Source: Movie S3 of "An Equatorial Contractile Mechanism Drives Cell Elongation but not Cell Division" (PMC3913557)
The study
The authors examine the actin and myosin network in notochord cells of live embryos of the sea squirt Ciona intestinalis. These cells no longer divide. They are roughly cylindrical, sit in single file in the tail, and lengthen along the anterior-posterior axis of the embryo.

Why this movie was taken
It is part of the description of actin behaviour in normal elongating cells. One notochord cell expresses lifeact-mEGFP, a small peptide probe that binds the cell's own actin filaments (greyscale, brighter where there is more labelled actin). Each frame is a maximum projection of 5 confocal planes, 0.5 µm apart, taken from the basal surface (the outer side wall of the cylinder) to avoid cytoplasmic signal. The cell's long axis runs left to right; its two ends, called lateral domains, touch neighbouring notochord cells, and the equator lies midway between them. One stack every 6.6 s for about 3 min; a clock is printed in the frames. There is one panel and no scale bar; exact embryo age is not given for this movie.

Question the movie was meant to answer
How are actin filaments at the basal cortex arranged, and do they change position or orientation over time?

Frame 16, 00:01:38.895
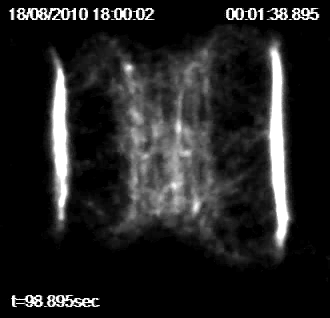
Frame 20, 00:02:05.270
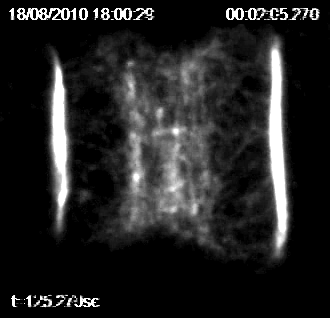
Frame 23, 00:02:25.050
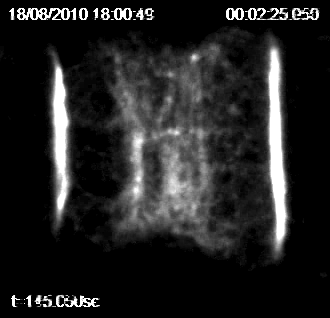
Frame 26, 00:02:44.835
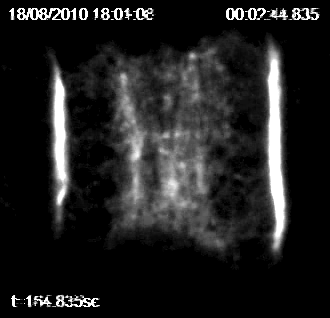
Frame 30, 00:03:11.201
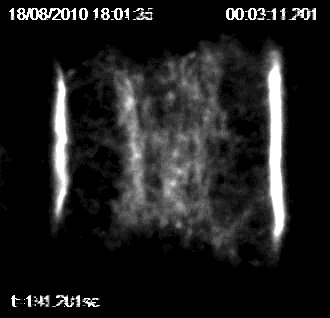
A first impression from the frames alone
A lengthwise line divides the belt into two circumferential zones; bridge, density step and bend all lie on it. Seen: from about 92 s the belt is denser and ordered below one circumferential level and sparser above it. The central node (frames 15-25), the bridge (19-28) and the vertex of the edge-bundle bend (21-29) all sit at this level. Very faint lengthwise signal appears to continue past the edge bundle toward the lateral domain around frame 24. The notes treat bridge and bend as separate events and do not describe the shared boundary. Established: the notochord surface faces different tissues around its circumference (nerve cord, muscle, endodermal strand). Inference: the line could be a boundary between basal sectors touching different tissues or matrix, with belt mechanics differing across it. Alternatively, the bridge could be a lengthwise cable that locally separates two belt regions. Caveats: a ridge in the curved surface, a focal step across the 5 planes or a video-compression block edge could create a density step, although the bridge tilts slightly and changes over time, which a fixed artefact would not do.

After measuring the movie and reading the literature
A brief lengthwise actin strand crosses the belt
In one elongating sea squirt notochord cell, a thin lengthwise actin strand appeared for about a minute along an edge between denser and sparser parts of the actin belt, and for part of that time a neighbouring belt bundle was bent at the same level.

Everything here rests on one event in one cell; it was not found in five other movies, most of them poorly suited. The decisive tests (z stacks, myosin label, cutting the strand, labelled neighbouring tissues) cannot be run on these files.

The belt of actin is uneven around the circumference. Its central part is about 30-50% brighter below one level than above it. The first reader dated this to 92 s, but averaged over the belt it is present from about frame 2. It does not divide the whole belt: the edge bundle lacks a steady step, circumferential filaments continue above, and in 9 of 30 frames a step elsewhere is larger. Steps of similar size occur in all three cells measured in Movies S1 and S4. Uneven density alone is ordinary.

What stands out is a lengthwise strand on that edge. It is the strongest such ridge in 13 of 30 frames (17-29), peaking at 132 s. In sampled frames 21-25, 74-85% of central columns have a maximum there, against about 20% on other rows. It is roughly 0.7 µm wide, drifts smoothly and changes tilt. Compression blocking exists but does not explain this, and published Fig 4A shows the step and the strand without labels. Extension to the lateral domain is unreliable.

The edge bundle bends at the same level, but only for part of the time. Its fitted vertex is within 0-2 px of the strand in 5 of 13 frames; in 8 it misses by 5-9 px, with weaker fits. The bend tends to follow strand brightness by two to three frames, on few points, and one angle was measured before the strand was strong.

The strand, the step and the brief bend are seen. Their cause is not. The reading I favour, at about 45%, is a strand in the cortex that pulls the edge bundle inward, perhaps built from the short lengthwise filaments the paper describes. A surface crease or bleb edge, or coincidence, are serious rivals. The tissue-contact reading has no positive support: the strand is brief and moves about 0.8 µm while the lateral domains barely shift. A small roll of the cell could mislead this test, so it is not refuted.

The nearest paper opened is the source itself, which shows the strand without, in the passages read, describing it. What remains new is modest: one strand spanning several bundles for about a minute.

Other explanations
R1. External tissue or matrix boundary (first reader): about 12%. For: the belt-wide step stays near one level to frame 17; laminin is dorsally enriched in Ciona notochord (PMC2966392). Against: the strand is transient and moves about 11 px (0.8 µm) in frames 17-30 while lateral-domain shifts change by only 1-2 px; no steady step in the edge bundle; similar steps occur at shifting positions in S1 and S4. Not excluded: a small roll would move cortex and boundary together, and the belt above and below shifts 6-9 px in the same window. The needed test, tissue labelling, cannot be run.

R2. Surface fold, crease or bleb-retraction edge: about 22%. For: blebs are frequent; a crease would make a bright line; the upper outline moves from y42 to y60 and back to about y50 in frames 1-21. Against: filaments continue without visible offset and fine contrast is not lost above. The needed test, z stacks, cannot be run.

R3. Codec, scan or focus artefact for the whole set: about 3%. Against: smooth motion, changing tilt, published figure.

R4. Chance coincidence of strand, step and bend: about 18%. For: steps are common, the vertex misses in 8 of 13 frames, one event. Against: agreement in consecutive frames 23-26 and similar time course.

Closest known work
Nearest opened: PMC3913557 (source, passages and Fig 4 opened). Same cell; short lengthwise filaments join the belt, and the strand is visible but unmentioned. Left as new: one strand spanning several bundles for about a minute, on a density edge, with a bend at its level for part of that time.

PMC4612727 (keyword passages opened): Ciona notochord; basal actin patches fuse into the ring in younger cells and bundles flow from both sides. Differs: earlier stage for patches; no lengthwise strand in the passages read.

PMC2966392 (keyword passages opened): dorsoventral aPKC and laminin asymmetry in Ciona notochord. Differs: no belt boundary.

PMC5077295 (keyword passages opened): bundles expelled from contracting yeast rings. Differs: not a strand linking bundles.

PMC4714978 and PMC7877910 (not opened, abstracts only): fusion of actin arcs and bundles formed from cortex in cultured cells; leads only.

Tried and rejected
Codec block edge (blocking measured, but the line moves through the grid). Focus loss above the line (fine contrast not lower). Step starting at 92 s (present from about frame 2). Line reaching the lateral domain (inconsistent). Drift as a decisive test of boundary versus cortex: ambiguous, since filaments run vertically and a small roll cannot be separated. S4 as a replicate for the line: ridge scores 0.11-0.28 at scattered rows against a peak of 0.49 here; the measure stays at 0.13-0.25 in frames 1-12 and rises on the visible line, so it detects a visible case, but the noisier probe gives weak power. S8 is mutant and S5 and S6 are too coarse.

